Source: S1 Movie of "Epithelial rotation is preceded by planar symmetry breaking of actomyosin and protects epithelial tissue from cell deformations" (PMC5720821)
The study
The authors film living Drosophila egg chambers, in which a single-layered follicle epithelium surrounds the germline cells and rotates within its basement membrane during part of oogenesis. They test how non-muscle myosin II behaves at the basal surface of the follicle cells, and whether the atypical cadherin Fat2 affects it.

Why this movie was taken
It is the control example for the youngest stage studied (stage 1/2, called rotation initiation), to be compared with later control stages and with fat2 mutants. The egg chamber was dissected and cultured ex vivo. Green is MRLC::GFP, the tagged regulatory light chain of myosin II (Spaghetti squash), expressed in a sqh null background so that no untagged protein competes. Red is a membrane dye (CellMask Deep Red) marking cell outlines. Single confocal view of the basal surface, anterior to the left. One frame every 6 s, 50 frames, clock in min:s from 00:00 to 04:54. Scale bar 5 µm.

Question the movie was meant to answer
How is the myosin II signal distributed at the basal surface of follicle cells at this stage, and does it move over time; if so, how fast and in which directions relative to the anterior-posterior axis?

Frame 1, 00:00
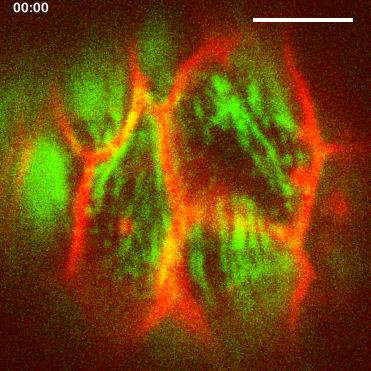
Follicle cells form a one-layer sleeve around the germline, their basal faces pressed against the basement membrane. In egg chambers generally, these cells crawl along this matrix using integrin adhesions, actin-rich protrusions and basal actin bundles aligned perpendicular to the anterior-posterior axis, and so the whole chamber rotates; Fat2 helps coordinate that polarity between neighbours. Myosin II can pull on the bundles. Because MRLC::GFP replaces the untagged light chain, its signal reports where myosin II sits, though not how active it is. The movie asks whether this basal myosin moves, and along which axis, as rotation begins.

At this moment the cells already hold myosin in discrete streaks and clumps, probably along actin bundles, rather than as an even sheet. Order is only partial: in the lower posterior cell the streaks run mostly across the anterior-posterior axis, while in its larger neighbour they run obliquely, with a nearly empty patch beside them. The wedge-shaped cell anterior to these has short, weaker streaks inside and myosin lining its lateral edges. The diffuse signal in the most anterior cells probably reflects the curved epithelium leaving the focal plane. Cells sharing a tissue axis thus have not fully matched their myosin arrays; one frame cannot show motion.

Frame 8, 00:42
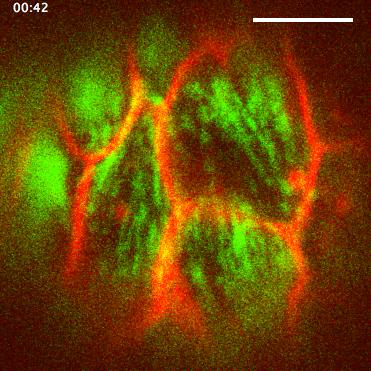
Basal myosin is remodelling within seconds while the cells stay nearly in place: their outlines shift by only a few tenths of a micrometre, so rapid migration cannot explain the changes. In the larger posterior cell, the compact oblique cable loosens into several thinner, dimmer streaks, while small MRLC::GFP puncta appear in the sparse region toward its anterior edge. Filaments are probably detaching, reassembling or sliding along actin, though slight focus changes could add to the dimming. The oblique orientation persists, so this cell has not yet aligned its array across the anterior-posterior axis.

In the wedge-shaped cell, by contrast, the inner streaks become more distinct and run mostly across that axis. In the lower posterior cell, the streaks overlapping its border with the larger cell fade and the membrane band there narrows, perhaps as basal protrusions withdraw. Each cell thus seems to reorganise on its own, with no shared direction of flow evident yet.

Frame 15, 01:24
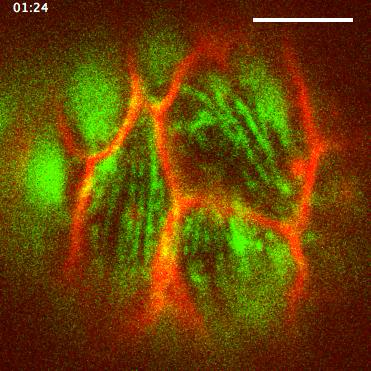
The larger posterior cell gathers its basal myosin into finer, longer cables. Its broad MRLC::GFP clumps give way over about 30 s to thin oblique lines, the longest about 5 µm, while the dim puncta toward its anterior edge merge into a short branch pointing a different way. Myosin filaments are probably joining and lining up along actin bundles, though a small focus shift could also sharpen them. The loosening noted earlier therefore looks like re-sorting rather than lasting loss.

The cables change shape more than position, and the oblique tilt persists. The lower cell meanwhile gains ground: its border bows into the larger cell, and the corner shared by all three cells has moved about 0.5 µm across the anterior-posterior axis since 00:00, while the outer corners have moved about 0.2 µm or less that way. This is local basal remodelling rather than rotation, perhaps as overlapping cell edges withdraw, though refocusing on a tilted junction could add to it. In the wedge-shaped cell, parallel beaded streaks now run more clearly across the axis. No sustained myosin flow along either axis is evident.

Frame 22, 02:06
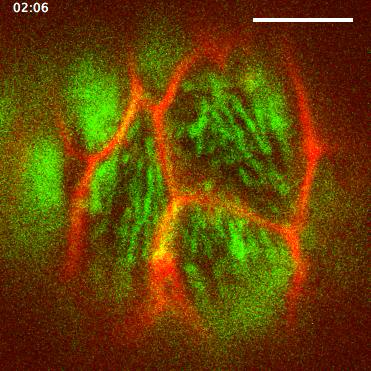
The larger posterior cell begins to dismantle the long cables it had just assembled, but only in part. Its longest oblique MRLC::GFP line stays close to 7 µm until about 02:00, then breaks at the end nearest the lower cell and measures about 5 µm at 02:06, while a companion of about 4 µm survives at the same tilt. Myosin filaments are probably turning over or pulling unevenly on longer-lived actin bundles; a slight focus change is possible, but the signal does not simply fade. The anterior branch strengthens and passes through a forked shape to lie more nearly across the anterior-posterior axis, so only this part of the array reorients.

The lower cell's dense clump narrows into a streak across that axis, and the wedge-shaped cell joins some beaded streaks into brighter, slightly tilted cables. A round membrane body inside the larger cell's posterior edge, clear of that edge at 01:30, merges with it by about 02:06; it behaves more like a vesicle than a protrusion, though a bleb is possible. The corner shared by the three cells has now moved about 0.7 µm into the larger cell. Myosin is locally mobile, but these cells share no steady flow.

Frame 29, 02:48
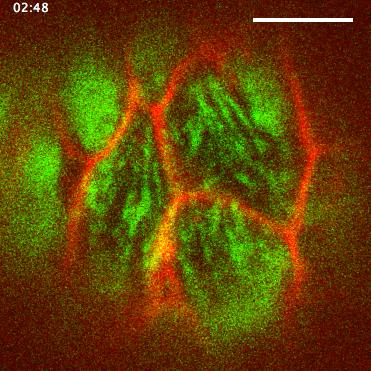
The wedge-shaped cell now gathers its basal myosin locally. Its long parallel streaks fragment, and from about 02:18 MRLC::GFP builds up mid-cell, forming by 02:36–02:48 an irregular clump roughly 2 µm long, still elongated mostly across the anterior-posterior axis; a second build-up lies beside its border with the lower cell. The streaks around the clump dim, so filaments may be sliding inward along actin bundles, although local assembly with loss elsewhere would look similar. The nearby outline does not visibly pinch in, so accumulation need not mean that the cell face is contracting.

The larger posterior cell keeps some oblique cables throughout. They shorten to about 2.5–3 µm around 02:18 and lengthen again to about 4 µm by 02:42–02:48, while the streaks toward its posterior side fade. Turnover at one tilt, some 25–30° from the across-axis direction, suggests that the underlying actin orientation outlasts individual myosin assemblies, though uneven focus could contribute. Its forked anterior branch becomes a compact streak nearly across the axis. The lower cell's streak broadens and dims as smooth haze spreads there, probably because part of its curved base is leaving focus. The cells still share no directed myosin flow.

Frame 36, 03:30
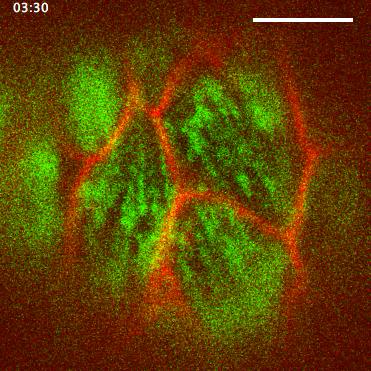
The larger posterior cell now gathers myosin locally, as the wedge-shaped cell did earlier. Its compact anterior streak widens from about 03:12 and, by 03:24, joins neighbouring MRLC::GFP into an irregular, branched patch roughly 4 µm long, while the long oblique cables beside it shorten and dim. Myosin may be drawn together by pulling between crosslinked actin bundles, although local assembly with loss nearby fits too. Short streaks toward the cell's posterior side keep the old tilt.

The wedge-shaped cell keeps a dense myosin spot mid-cell while parallel streaks extend from it. From about 03:12 this spot borders a round, myosin-poor gap nearly 1 µm wide that stays in place, so myosin partly rings it; an adhesion site or a vesicle pressed against the membrane could exclude it, but neither is labelled. On the border with the lower cell, a small membrane bump appears at about 03:00, and by 03:12–03:30 faint membrane lies just inside the lower cell, perhaps a brief protrusion or vesicle. The three-cell corner has moved about 0.9 µm into the larger cell, whose base has narrowed. These asynchronous local changes still do not amount to a directed flow.

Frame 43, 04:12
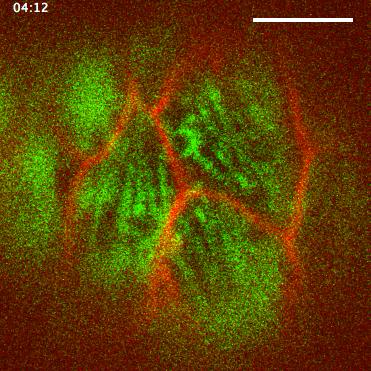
The larger posterior cell keeps concentrating basal myosin near its anterior edge. The branched MRLC::GFP patch tightens by 04:00–04:06 into a bright knot with short arms. An oblique cable also links up from the knot toward the border with the lower cell, then breaks into beads by 04:12. A knot with arms would fit myosin pulling on actin bundles that cross there, though local assembly remains possible. The new cable repeats the old tilt, which again suggests a longer-lived actin scaffold.

The wedge-shaped cell disperses its dense clump after 03:48 into several parallel streaks across the anterior-posterior axis. The brightest spot now lies about half a micrometre away on a neighbouring streak, still bordering the myosin-poor gap, which has kept its place. On the border with the lower cell, the membrane lying inside that cell touches the border again by about 03:42–03:48 and forms a small bulge, over which myosin rises by 04:06; it may be a basal protrusion or a vesicle docking at the edge. Myosin remains locally dynamic without shared flow.

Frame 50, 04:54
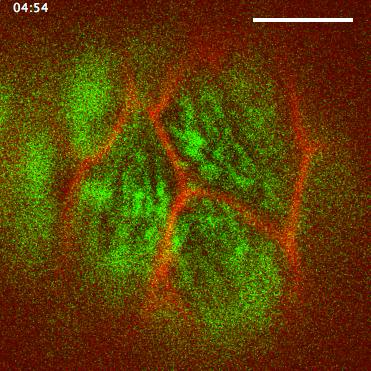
The larger posterior cell turns its star-shaped myosin knot into a broader, more compact cluster. From about 04:36 the short arms fill in and MRLC::GFP gathers into a patch 1–2 µm across that hardly travels. Oblique beads beside it join into short, thick cables at the same old tilt. Pulling between crossing actin bundles could keep feeding the knot, though local assembly would look similar.

In the wedge-shaped cell, the streak nearest its posterior border strengthens by 04:36–04:42, then breaks into shorter, thicker segments by 04:54, still across the anterior-posterior axis. The lower cell loses its short streak near the shared corner. The membrane bulge on the wedge–lower border shrinks but leaves myosin along that edge, as if a small protrusion had withdrawn.

Across nearly five minutes, each cell's basal myosin pattern loses about half its resemblance to itself within a minute, yet no sustained collective flow appears. The three-cell corner has moved about 1 µm across the axis, into the larger cell, while the outer corners moved by less than 0.3 µm and not all the same way: the cells remodel a shared border without the chamber visibly rotating.

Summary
Follicle cells crawl on the basement membrane using adhesions, protrusions and basal actin bundles, on which myosin II can pull. In this young chamber the cells stay nearly in place while their basal myosin reorganises: each cell's pattern loses about half its resemblance to itself in a minute. At 00:00 MRLC::GFP forms separate streaks and clumps. The larger posterior cell gathers oblique cables by 01:24, partly breaks the longest after 02:00, keeps others of about 3–4 µm to 02:48, and builds an anterior patch from 03:12 that becomes a compact cluster by 04:54. The wedge-shaped cell forms parallel streaks mostly across the anterior-posterior axis, clumps them around 02:36–02:48, and has dispersed the clump into streaks by 04:12. The lower cell reshapes its clump, then loses most distinct streaks as haze spreads. Cable tilt outlasts individual cables, probably because actin persists longer than myosin assemblies. The border between the larger and lower cells shifts about 1 µm into the larger cell, about half of it by 01:24, while the outer corners move less than 0.3 µm across the axis. Stage 1 chambers elsewhere rotated at about 0.2 µm/min on average [PMC12424739], which would give 1 µm here, so this is local border remodelling without visible rotation. Bleaching and probable focus drift make losses less certain than local gains.

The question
The movie answers this partly. Basal myosin is uneven, forming puncta, streaks and clumps in the interior and along some borders (00:00, 01:24). Streaks lie within about 12° of the across-axis direction in the wedge-shaped cell but 25–30° from it, tilted the other way, in the larger cell, so alignment is incomplete. The pattern changes clearly (01:24, 02:48, 03:30, 04:54). In this study's actin-depleted stage 7 chamber it keeps most of its resemblance after a minute, so noise alone is unlikely to explain the change, although stage and treatment both differ. Net movement along the streaks is no more than about 0.1 µm/min in any cell; in the stage 7 control, cells and myosin together move about 0.4 µm/min across the axis. This does not exclude short movements both ways. I give no speed for single streaks: a frozen pattern with the same noise yields similar apparent frame-to-frame speeds, and sliding cannot be separated from assembly and loss.

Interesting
1. The larger cell ends with myosin concentrated near its anterior border, where signal was sparse at 00:00: the anterior third of its base goes from about 22% to 38% of its signal. This could be local contraction, myosin turnover or tilt of the focal plane. I am moderately sure of the redistribution, unsure of its cause. Z-stacks with an actin marker and photobleaching would help.

2. Neighbours keep different cable tilts while their myosin assemblies come and go. Each cell's actin may hold its own orientation before the tissue aligns. I am fairly sure of the tilts, less of the scaffold. Film LifeAct with myosin, then depolymerise actin or inhibit Rho kinase.

3. The membrane band between the larger and lower cells narrows from about 1.5 to 0.5 µm as it moves into the larger cell. Overlapping edges may be withdrawing. Fat2-dependent basal motility without rotation was seen in older chambers whose rotation had been delayed [PMC12424739], and this could be its counterpart. I have moderate confidence in the shift and low confidence in the cause, since most borders sharpen, as focus drift would predict. Label single cells mosaically, with a Scar/WAVE complex reporter, in z-stacks, and test whether the shift follows myosin changes.

